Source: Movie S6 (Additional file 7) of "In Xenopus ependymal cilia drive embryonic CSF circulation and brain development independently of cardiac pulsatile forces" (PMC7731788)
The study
The authors use optical coherence tomography (OCT), a label-free cross-sectional imaging method, to film the brain ventricles of living Xenopus tropicalis embryos and tadpoles, and test what cilia and the heart contribute to cerebrospinal fluid (CSF) flow.

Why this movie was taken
It looks closely at the choroid plexus of the 4th ventricle in an agarose-embedded stage 49 tadpole, mid-sagittal plane. Left panel: before nickel chloride (NiCl2 6H2O). Right panel: after it was injected into the ventricular system to interfere with ciliary movement (methods: 25 nL of 50 mM in artificial CSF, into the third ventricle). There is no stain; grey level is OCT signal. Labels mark the choroid plexus, the 4th ventricle and, on the right, cilia. The number at top right appears to be a frame counter (0 to 499), not a clock. The caption gives 30 fps, without saying whether this is acquisition or playback. The delay after injection is not stated. Scale bars 50 µm.

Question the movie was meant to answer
What motion, if any, is visible along the choroid plexus surface, and how do the recordings before and after nickel chloride compare?

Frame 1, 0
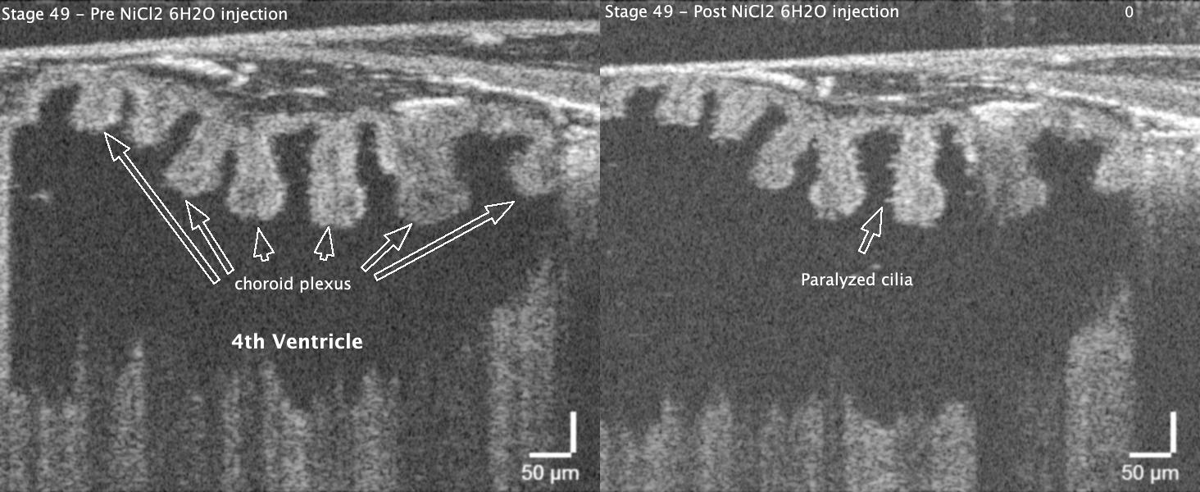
The choroid plexus hangs from the thin roof of the 4th ventricle as a row of folds, roughly 100 µm long at their deepest, surrounded by CSF that looks dark because it scatters little light. In vertebrates generally, each fold is a sheet of secretory epithelium over a vascular core; the epithelium pumps ions, and water follows to make CSF. Its apical surface faces the ventricle and can carry motile cilia, whose dynein motors bend the axoneme and stir the fluid next to the cells. Heartbeat can add a separate, pulsatile push to the tissue and the CSF. Nickel is known to inhibit axonemal dynein, so the comparison asks whether surface motion depends on ciliary beating.

In this frame the plexus keeps its folded form after nickel, and the similar fold pattern suggests the same animal in nearly the same plane. Fine projections roughen the fold edges after injection, most clearly on the two long central folds, whereas the edges before injection look smoother. This would fit cilia or ciliary tufts that blur out while beating and become resolvable when still, but a single frame cannot show motion, and "paralyzed" is the authors' label. A small scattering particle in the CSF before injection may serve as a natural flow tracer.

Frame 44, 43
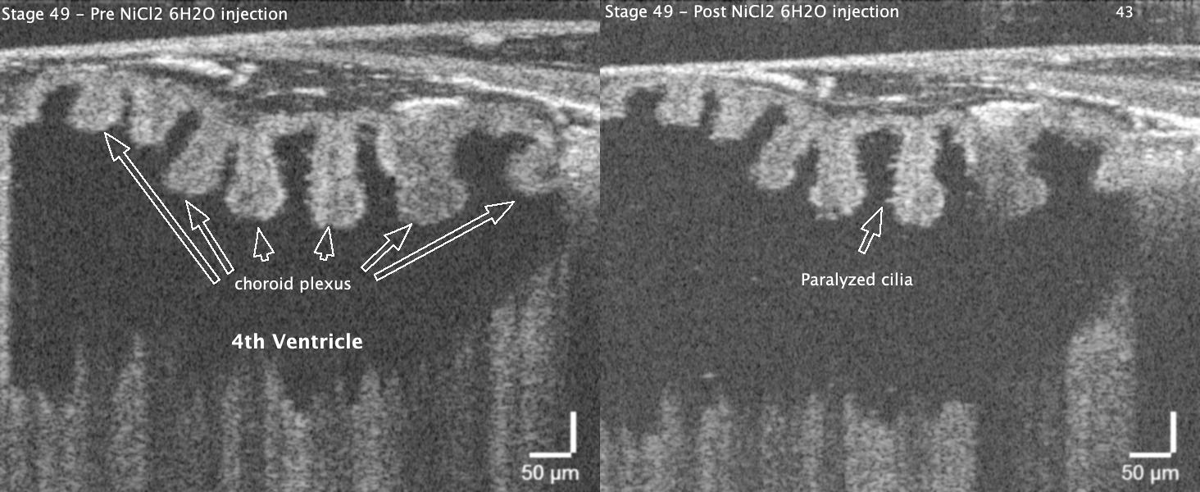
Before nickel, the plexus surface changes from one count to the next. Short, thin projections reach into the CSF between the long central fold and its broad neighbour, then vanish and reappear, and others fringe nearly every fold edge, including the facing edges of the two long folds. Beating cilia or ciliary tufts, caught at different points in their stroke or crossing the imaging plane, would probably look like this. My earlier contrast of smooth edges before nickel and rough edges after was too simple: what differs is persistence. After nickel, the projections on the two long folds stay in the same places, consistent with stalled axonemes that remain attached to the epithelium.

The folds themselves barely shift. Before nickel, dark curved bands come and go inside the fold nearest the far ventricular wall, perhaps from blood cells passing through its core. The small particle seen at count 0 rises roughly 10-15 µm toward the roof while drifting outward, and fades by about count 20. After nickel, the CSF still moves: a particle beneath the outermost folds drifts about 20 µm outward, away from the central pair, by count 43, and one below the two long folds moves the same way. The cause of that drift is not visible.

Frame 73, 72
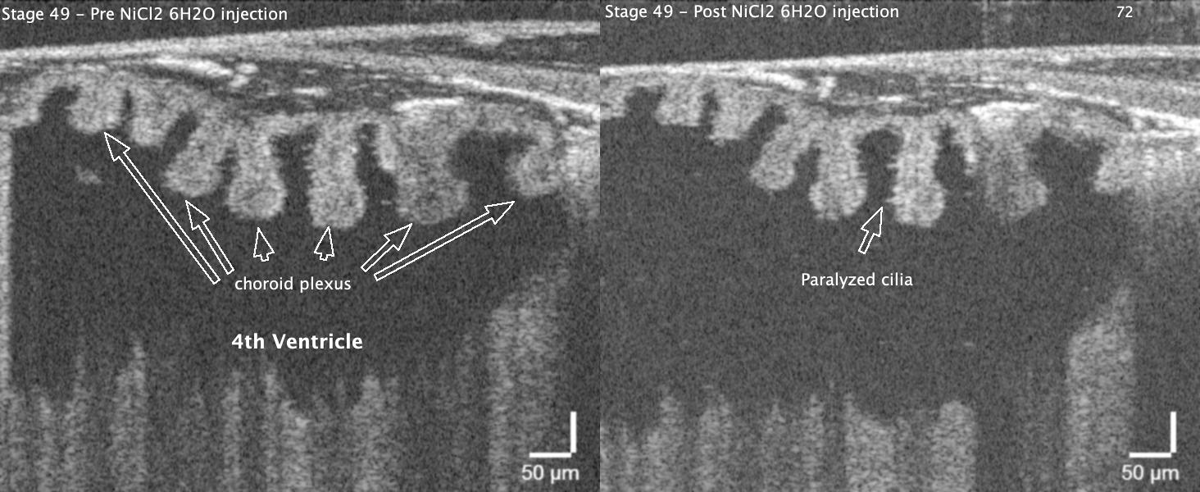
The ciliated surface keeps working before nickel. In the cleft between the long central fold and its broad neighbour, fine projections appear, shift along the neighbour's edge and vanish, while the folds hold their place. This supports cilia moving locally over a steady epithelium rather than a heartbeat rocking the folds, though sampled frames cannot give a beat frequency. After nickel, the projections facing each other across the gap between the two long folds keep nearly the same positions, as expected if inhibited dynein leaves the axonemes standing.

CSF particles add a cautious comparison. Before nickel, a small clump enters the plane below the folds farthest from the central pair, and changes shape within a few counts, perhaps tumbling or crossing the plane in moving fluid. After nickel, a speck deep in the ventricle barely shifts from count 62 to 72, suggesting slow flow at that spot. Sparse specks at different depths and places cannot establish an overall difference in flow.

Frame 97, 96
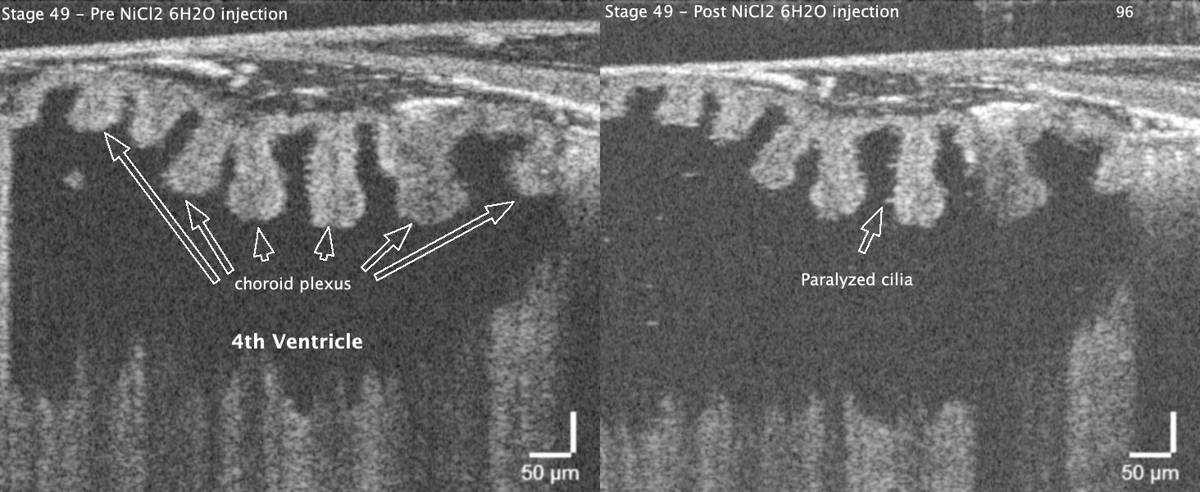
The CSF before nickel carries the suspended clump slowly while turning it. Over 24 counts the clump passes from broad to tailed to triangular to compact, while drifting roughly 18 µm away from the central folds. Because it stays in view throughout, tumbling in sheared or gently recirculating fluid now seems likelier than a quick pass through the plane, though tilting out of plane could add to its changing outline. Ciliary beating could supply that shear, but pulsation could too.

At the epithelium, the projections in the cleft beside the broad fold still change from count to count, with few caught at 96, and the central fold's other edge bristles in the same irregular way, so surface activity remains local. After nickel, the projections between the two long folds persist at steady strength. The CSF there is not still: two particles deep beneath the outermost folds each move 12-13 µm outward and slightly deeper in 12 counts, and one far below the long folds nearly 10 µm outward. A speck close under the outermost folds barely moves between counts 88 and 96. Flow after nickel is therefore slow near those folds and quicker deeper down. With drift in both recordings, these tracers do not yet show that nickel slowed bulk CSF.

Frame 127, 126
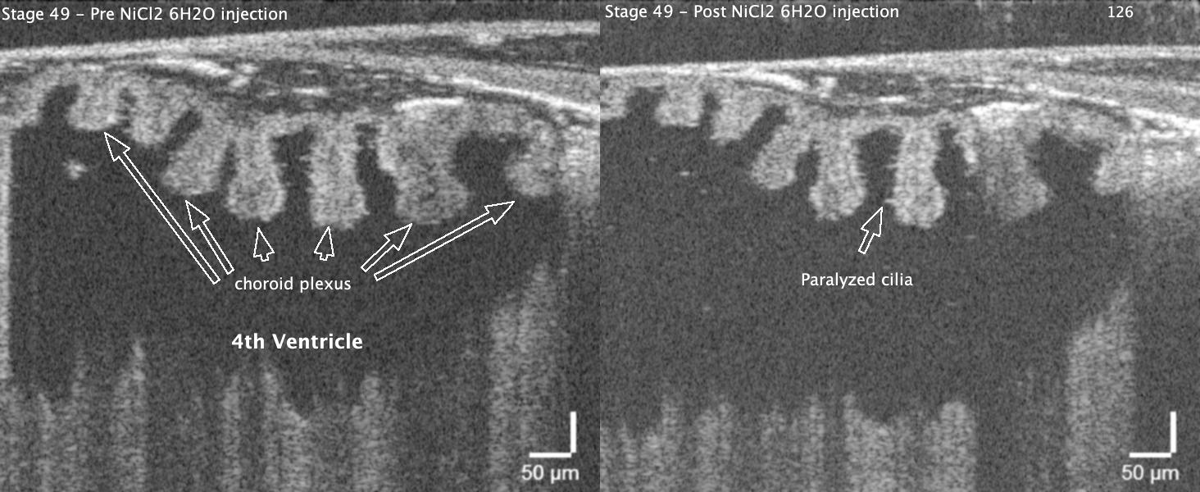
Before nickel, surface activity changes at every count along the cleft between the long central fold and its broad neighbour. Projections show on the neighbour's upper edge in one count, lower in the cleft in another and on the central fold's side in a third, with no carry-over from one count to the next. The cilia therefore probably move through a good part of a stroke between counts, too fast for this sampling to follow. The epithelium beneath stays put, so beating cilia fit better than heartbeat. After nickel, projections on the facing sides of the two long folds keep their places, as expected of arrested axonemes.

The tracers now offer a better-matched comparison. Before nickel, the tumbling clump stops moving outward and rises about 12 µm toward the roof over 30 counts, so its path is curving, which suggests local recirculation. After nickel, specks at a similar position move only a few micrometres. Deeper in the ventricle, though, particles after nickel still drift outward by about 0.6-1 µm per count. Slower flow near the plexus without ciliary stirring is possible, but the tracers differ in size and perhaps depth, so this cannot be settled here.

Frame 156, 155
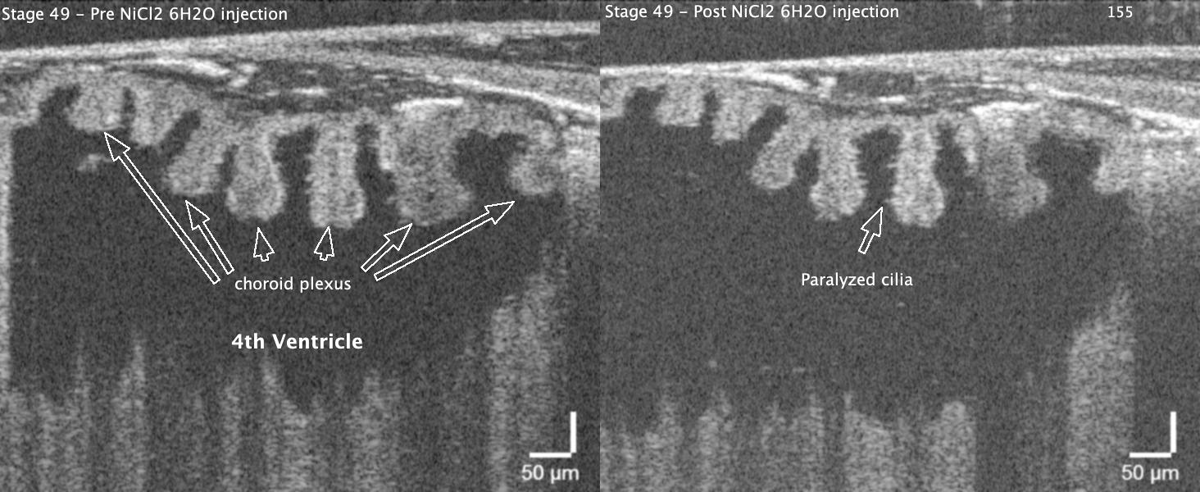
Before nickel, the CSF beneath the folds farthest from the central pair now carries the clump back toward the central folds. It moves roughly 20 µm sideways and about 10 µm closer to the roof, whereas its earlier drift was away from the central pair. Outward, then up, then back inward along the fold tips is three sides of a loop, which strengthens the case for a small recirculating eddy, probably cilia-driven, although slow pulsatile or convective flow could also turn it. The clump compacts near count 145 and is stretched by 155, so tumbling continues and makes its exact displacement uncertain.

Projections still come and go along the long central fold's sides while the epithelium holds still, consistent with ongoing beating. After nickel, those between the two long folds remain standing. A speck beneath the outer folds, close to where the clump turns before nickel, stays within a few micrometres until about count 150, then is lost, perhaps by leaving the plane. That contrast favours weaker local stirring near the plexus after nickel, but does not measure bulk CSF flow.

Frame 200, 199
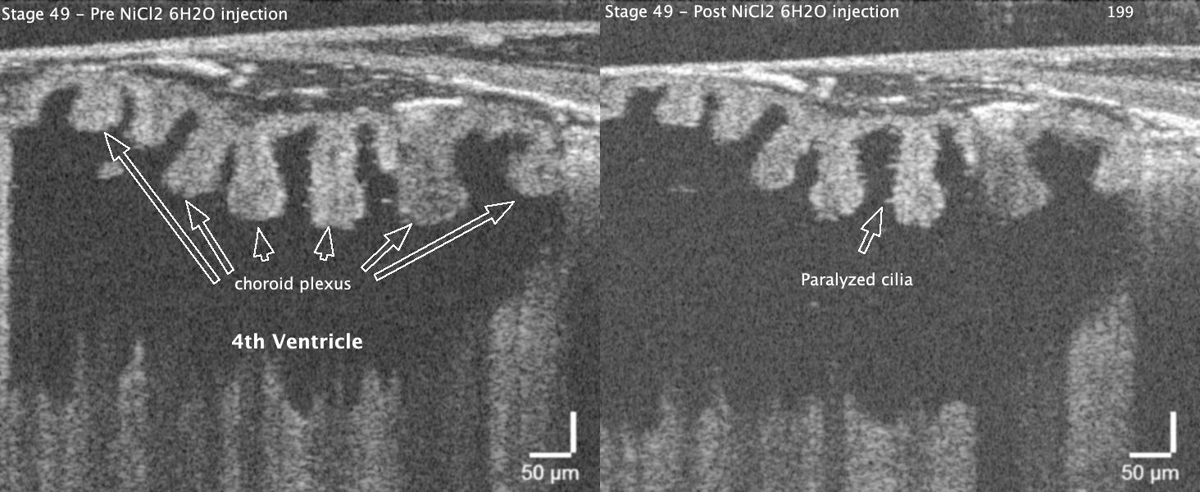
Before nickel, the CSF carries the clump along the underside of the outermost folds, more than 20 µm farther toward the central pair. Its rise stops near count 175, and from about 185 it turns down, ending some 10 µm farther from the roof than at count 155. Added to its earlier outward drift, rise and return, this downturn brings the path most of the way round a loop about 50 µm wide, turning toward the central pair on the fold side. A small recirculating eddy is the simplest reading. Cilia on the nearby folds would be well placed to drive it, though pulsation or convection remain possible. The clump keeps shifting outline, consistent with tumbling.

At the epithelium, fine projections on the long central fold still fade and reappear along its sides. After nickel, those between the two long folds stay in place, fitting arrested axonemes.

After nickel, the CSF moves differently at the same site: specks just beneath the outermost folds stay put or creep outward at about 0.3 µm per count, with no turn. Farther from the roof, below the cleft beside the broad fold, a particle drifts more than 25 µm outward between counts 155 and 199. Some CSF motion therefore persists without visible beating, but as one-way drift.

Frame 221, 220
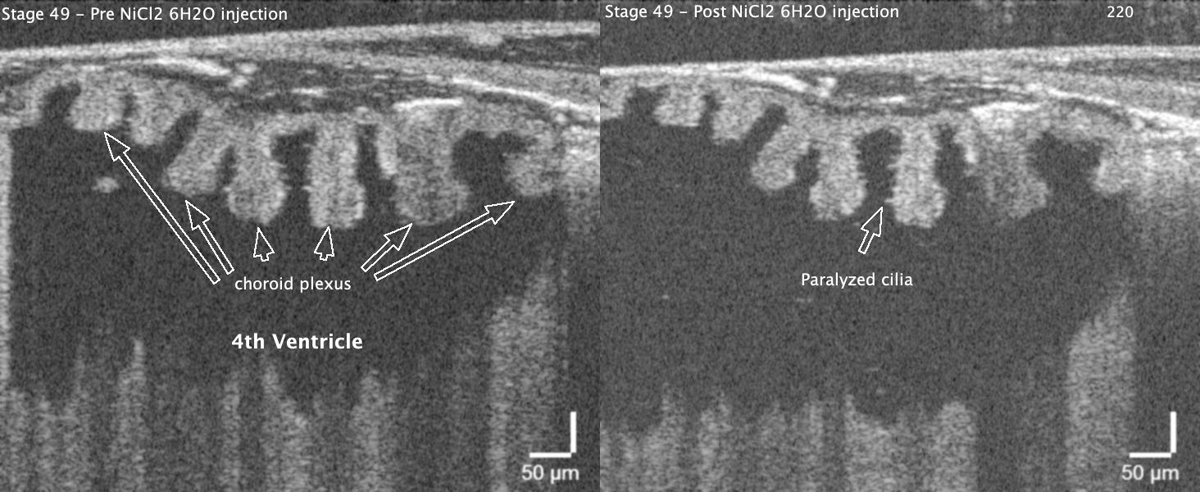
Before nickel, the CSF beneath the outermost folds carries the clump down the side of its path nearest the central pair, roughly 17 µm farther from the roof over 21 counts, while it begins to edge outward by about 5 µm. The clump rounds up from elongated to compact as it goes, consistent with further tumbling. The descent is smooth and bends outward at its end, as the descending limb of an eddy would. A clump this size could also settle under gravity, but settling cannot explain the earlier rise or the sideways reversals, so circulation remains the better account.

Projections also show on the facing edges of the two long central folds at counts 211-220, changing from count to count as they have there since the start, while the folds hold still, as with beating cilia sampled faster than they can be followed. After nickel, the projections in the matching gap keep their places, consistent with arrested axonemes. The CSF there still drifts outward: a speck deep below the inner long fold moves only about 7 µm, while another deep beneath the outermost folds moves roughly 15 µm. Slow, uneven transport persists.

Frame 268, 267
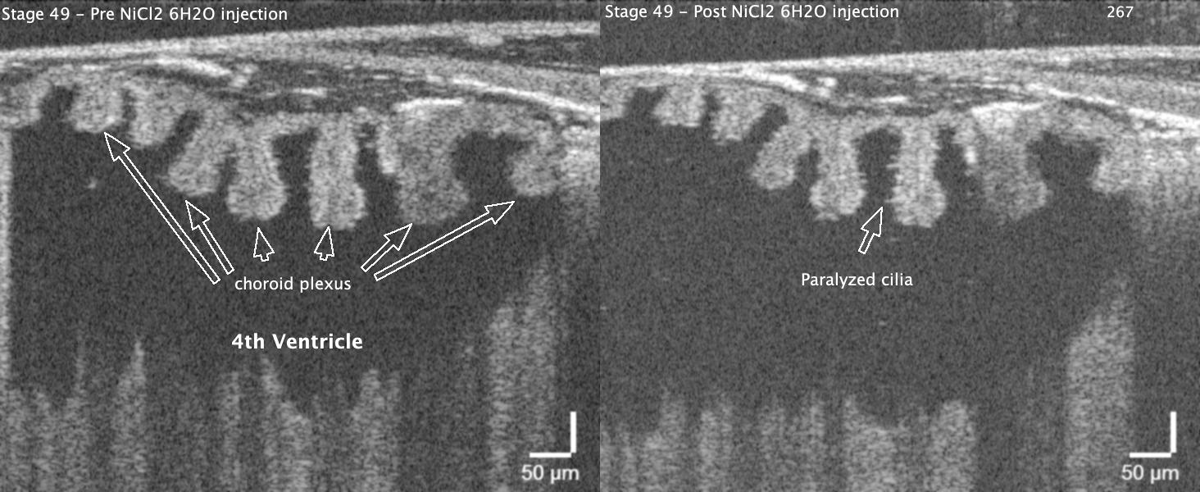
Before nickel, the CSF beneath the outermost folds stops the clump's descent near count 235 and carries it roughly 17 µm outward, away from the central pair. By count 267 the clump has started to rise again by a few micrometres. Settling under gravity would not do this. The clump has now gone out, up, back along the folds, down and out again, and lies about 15 µm from where it came clearly into view near count 66, so the loop is nearly closed and a local eddy is well supported. The clump also shrinks to a faint speck by count 267, probably because it turns edge-on or partly leaves the plane.

On the long central fold, projections come and go along the edge facing its long neighbour and high in the opposite cleft, over epithelium that barely moves. This still fits ongoing ciliary beating. After nickel, the projections in the labelled gap remain standing, as expected of stalled axonemes. The CSF there flows outward unevenly: particles beneath the outermost folds move close to 1 µm per count, while a streak-like one in deep mid-ventricle nearly holds its place between counts 228 and 236. None of those followed beneath the outermost folds turns back.

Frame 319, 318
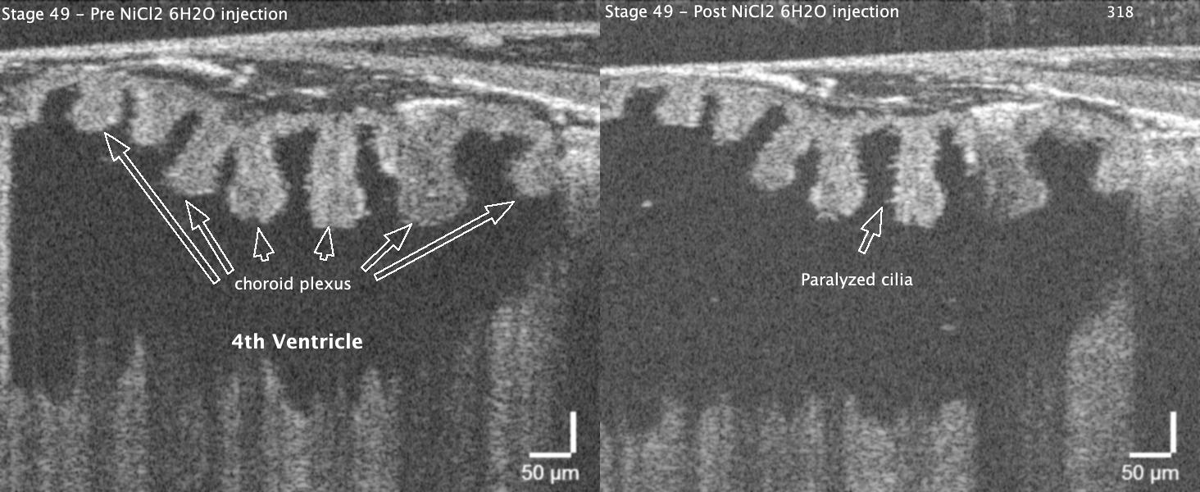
Before nickel, the CSF carries the faint clump through another turn. From count 267 to 318 the clump, though dim, rises more than 25 µm toward the outermost folds and shifts about 15 µm back toward the central pair, so it re-enters the path it followed near count 170. Repeating the same outward, upward and inward course makes a recirculating eddy the best account of its motion. Its dimness probably means it runs partly outside the plane here.

After nickel, the CSF still moves although the cilia look arrested, but in one direction. A bright particle beneath the outermost folds drifts about 8 µm outward and slightly deeper between counts 301 and 318, and another deep under the broad fold roughly 10 µm outward. The folds hold still, so this is fluid transport rather than tissue shift. Heart pulsation, slow convection or residual flow from the injection could drive it. The deep particle moves about as fast as the clump does before nickel; what is missing after nickel is the turning flow beneath the outermost folds.

The surface contrast remains. Before nickel, small projections are caught in the cleft beside the broad fold at counts 277, 293 and 302, each time in a different arrangement, fitting sampled beating. After nickel, those between the two long folds persist.

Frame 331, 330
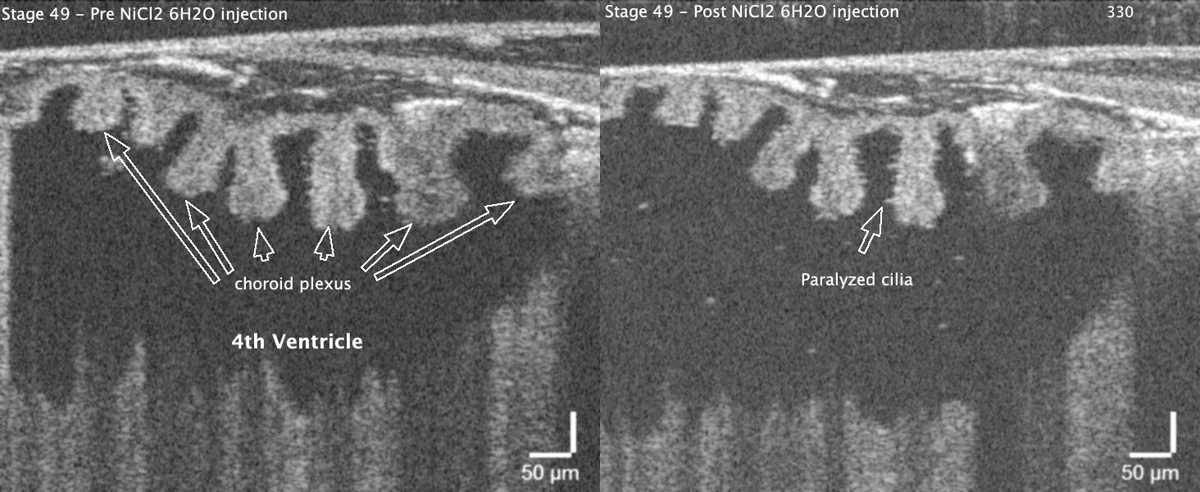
After nickel, the CSF keeps drifting as a body. The bright particle beneath the outermost folds, the deep one under the broad fold and a third between them in mid-ventricle each move roughly 5-6 µm toward the outermost-fold side over 12 counts, with little change in depth. Three separated tracers agreeing, without obvious reversal, fits slow transport across the ventricle better than simple back-and-forth motion. Net pulsatile flow, convection or residual injection flow could each sustain it without beating cilia.

Before nickel, the clump beneath the outermost folds brightens again at the top of its path and starts down on the side nearer the central pair, by about 6 µm. Because it can be followed faintly up to this point, it is most likely the same tracer beginning a second descent, brightening as it swings back into the plane.

At the surface, flecks show high in the cleft beside the broad fold near count 325 and are present both high and low by 330, while the folds stay still. The low fleck stands out in the middle of the cleft, but flecks return to that spot repeatedly, so a long ciliary tuft is likelier than passing debris.

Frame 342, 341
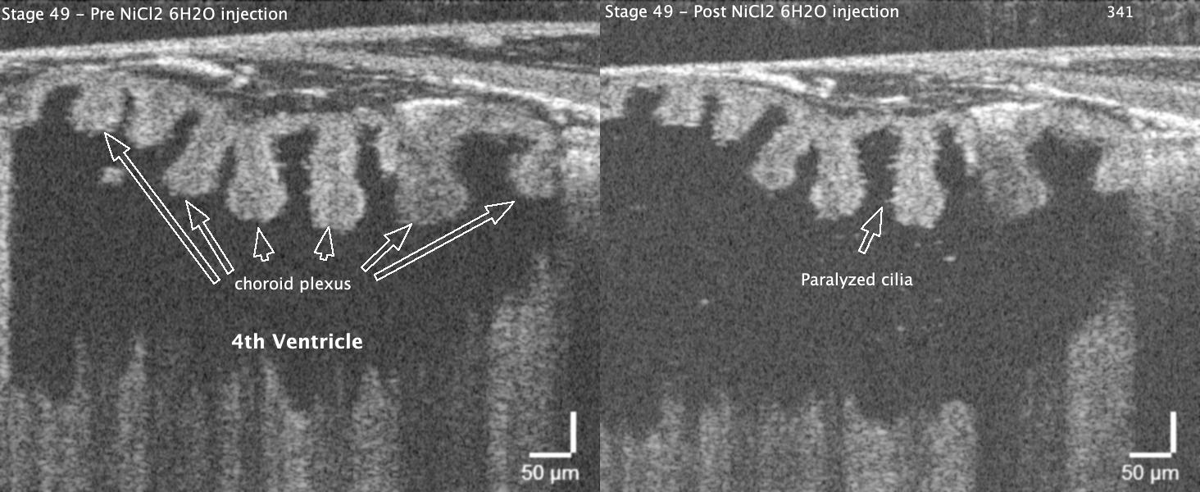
Before nickel, the plexus surface looks different at nearly every count in the cleft beside the broad fold. The low fleck that stood out at count 330 is gone within about two counts, a bright one shows high in the cleft at 334, the cleft is almost clear at 336, and flecks show high and low at 339. Reappearance near the same levels over steady epithelium fits cilia, but the apparent quiet counts need not be pauses: a fast beat caught at arbitrary moments would leave some counts nearly empty by chance. Beneath the outermost folds, the clump moves down another 12 µm or so on the side nearer the central pair, along the line of its first descent, as expected of a second circuit of the eddy.

After nickel, projections between the two long folds still stand, as expected of arrested axonemes, while CSF keeps drifting toward the outermost folds. A particle below the cleft beside the broad fold moves roughly 10 µm, the bright one beneath the outer folds nearer 5 µm. This unevenness suggests sheared flow rather than uniform translation, although particle depth across the plane is unknown. Motion therefore persists without visible beating, its driver unresolved.

